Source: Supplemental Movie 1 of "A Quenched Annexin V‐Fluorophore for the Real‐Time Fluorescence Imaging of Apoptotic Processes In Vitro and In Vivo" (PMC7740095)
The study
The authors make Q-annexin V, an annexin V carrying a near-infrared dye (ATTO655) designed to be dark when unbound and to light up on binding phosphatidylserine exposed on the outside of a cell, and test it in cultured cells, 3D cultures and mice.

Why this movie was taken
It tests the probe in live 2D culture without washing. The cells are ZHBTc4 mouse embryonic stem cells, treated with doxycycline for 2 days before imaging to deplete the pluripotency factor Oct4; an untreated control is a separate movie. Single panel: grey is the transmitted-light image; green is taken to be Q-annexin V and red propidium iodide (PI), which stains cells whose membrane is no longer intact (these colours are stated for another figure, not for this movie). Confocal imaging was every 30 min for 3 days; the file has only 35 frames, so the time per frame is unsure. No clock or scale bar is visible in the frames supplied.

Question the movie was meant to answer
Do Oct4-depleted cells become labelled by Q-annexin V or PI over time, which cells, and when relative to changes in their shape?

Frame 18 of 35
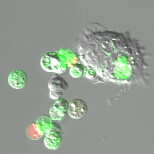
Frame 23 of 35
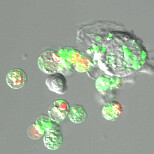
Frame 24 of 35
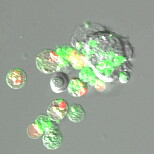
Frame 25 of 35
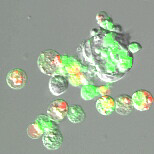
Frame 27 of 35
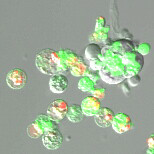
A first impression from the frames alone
Dead cells can lose their PI signal, so late PI counts would miss some leaky corpses. Seen: the detached sphere is Q-annexin V-positive without PI at frame 17, has PI spots at frames 18-20, then shows almost none from 21 to 35 while Q-annexin V remains. The cell filled with PI at frame 14 fades gradually, while the compact PI ball in a nearby cell stays bright, arguing against uniform bleaching. Inference: DNA degradation or escape of chromatin fragments could remove PI targets. Rotation and focus remain possible. Membrane resealing is less likely, but cannot be excluded and would not by itself remove DNA-bound PI.

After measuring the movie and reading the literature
Dead stem cells' red death stain slowly fades
In a three-day movie of dying mouse stem cells, one dead cell lost about 83% of its red death stain and another showed red for only about three frames, but the other dead cells followed long enough also dimmed somewhat, so bleaching or focus may share the blame, and loss of such stains through DNA breakdown is already known.

The tests that would settle the cause (z-stacks, a DNA marker, a second dye, nuclease inhibition, a bleaching control) cannot be run on this merged single-plane movie. What can be tested is whether the red loss is real, how common it is, and whether optics suffice.

The loss is there. Cell B, filled with propidium iodide (PI) when it appears at frame 14, ends at 0.15-0.17 of its frame-16 peak in three regions of interest, with a half-life of about 8 frames, roughly 16 h on the time base inferred from Fig. 4a. Sphere A is annexin-positive without PI at frame 17, has PI at 18-20, and is at background from about 24 while annexin remains.

It is not general. Of ten cells followed after turning PI-positive, one (A) loses visible PI; nine still show some at the end. So the warning that late PI counts miss corpses rests on 1 of 10, and that one is ambiguous: A's transmitted-light sharpness fell as its red vanished, and a nearby trio loses and regains PI with annexin within frames 28-31, so position alone can hide PI here. In A's favour, annexin rose as PI fell, and PI did not return while annexin varied widely.

B is better focused, but bleaching is harder to dismiss than the first reader thought. All four stationary cells with long tracks decline. Ten frames after peak, excluding clipped pixels, B retains 0.33-0.39 against 0.48, 0.63 and 0.64: B is the extreme of a graded decline, not a lone exception. The ball used as a bleaching control is 30-47% clipped. Two cells gaining PI at the same time exclude a global loss of detection, not cumulative bleaching. I put nucleic-acid loss as B's main cause at about 50% and bleaching at about 35%.

The paper states only that annexin-positive cells later became PI positive. Its Fig. 4a shows B dimming and A annexin-positive without PI at 48 and 64 h, uncommented in the passages read. The untreated movie has no PI-positive cell in any of its 35 frames, so repetition cannot be tested.

Dye loss from dead cells is known. Secondary necrotic Jurkat cells become 7AAD-low through serum DNase I, with a resistant subset (PMC4047901); nucleases reduce DNA staining in such cells (PMC4535789); bacterial ghosts lose PI beyond bleaching (PMC5007472). What remains new is a possible, mechanistically untested example in one stem-cell movie.

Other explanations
1. FOCUS OR ROTATION. A: about 50%, the leading rival. B: about 10% (steady sharpness, gradual decay in three ROIs).
2. PHOTOBLEACHING OR OTHER SHARED DECLINE. Main cause in B: about 35%. For: 4 of 4 long-tracked cells decline, upper-left to 0.48 at 10 frames against B's 0.33-0.39. Against: rates differ between cells under the same scan; C and mid gain PI, though newly entering dye does not rule out bleaching of older dye. Does not readily explain A, which goes in about 2-3 frames.
3. CLIPPING, COMPRESSION, BACKGROUND RISE (134 to 152). Under 5% for B as a whole, because PI-only panels agree; but it distorts the comparison cells.
4. RESEALING. Under 5%; would not remove bound PI.
5. IDENTITY SWAP of A. About 5-10%; argued against by continuity.

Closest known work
NEAREST: PMC4047901 (opened). Jurkat late apoptotic/secondary necrotic cells go from 7AAD-high to 7AAD-low through serum DNase I, with a resistant subset. Same: some dead cells lose an impermeant DNA dye. Differs: human serum, flow cytometry. Heat-inactivated FCS had no effect there, so a serum nuclease cannot be assumed here.
- PMC4535789 (opened): endogenous and serum nucleases lower DNA-dye signal in secondary necrotic Jurkat cells; flow cytometry.
- PMC5007472 (opened): PI time-lapse of single bacteria; lysed ghosts lose PI, other dead cells plateau, decline exceeds bleaching and matches lower DAPI. Same pattern with the controls missing here.
- PMC5261025 (opened): detached dead cells leave the focal plane; supports the focus rival.
- PMC6980413 (opened): ruptured cells under-counted by trypan blue but PI-positive; different cause.
- PMC9959986 (abstract only): serum degradation of DNA-histone meshes.
LEFT AS NEW: only a possible example in Oct4-depleted mouse stem cells with annexin followed in the same cells, mechanism untested.

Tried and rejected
- Far-left and upper-left discs in a check were misplaced; redone in a check.
- Fixed trio discs were confounded by movement; replaced by a wide box.
- The claim that other cells retain 63-91% while B keeps 32% compared cells at different ages and included clipped pixels; replaced by the age-matched, clip-tolerant test, which weakened it.
- The bright ball as proof against bleaching was dropped (clipped).
- 'Monotone decay' of B withdrawn (1-3 up-steps of 19).
- No plume or displaced red found near A or B.
- Dimming of the upper PI clump after frame 27 not counted: DIC and green degrade too.

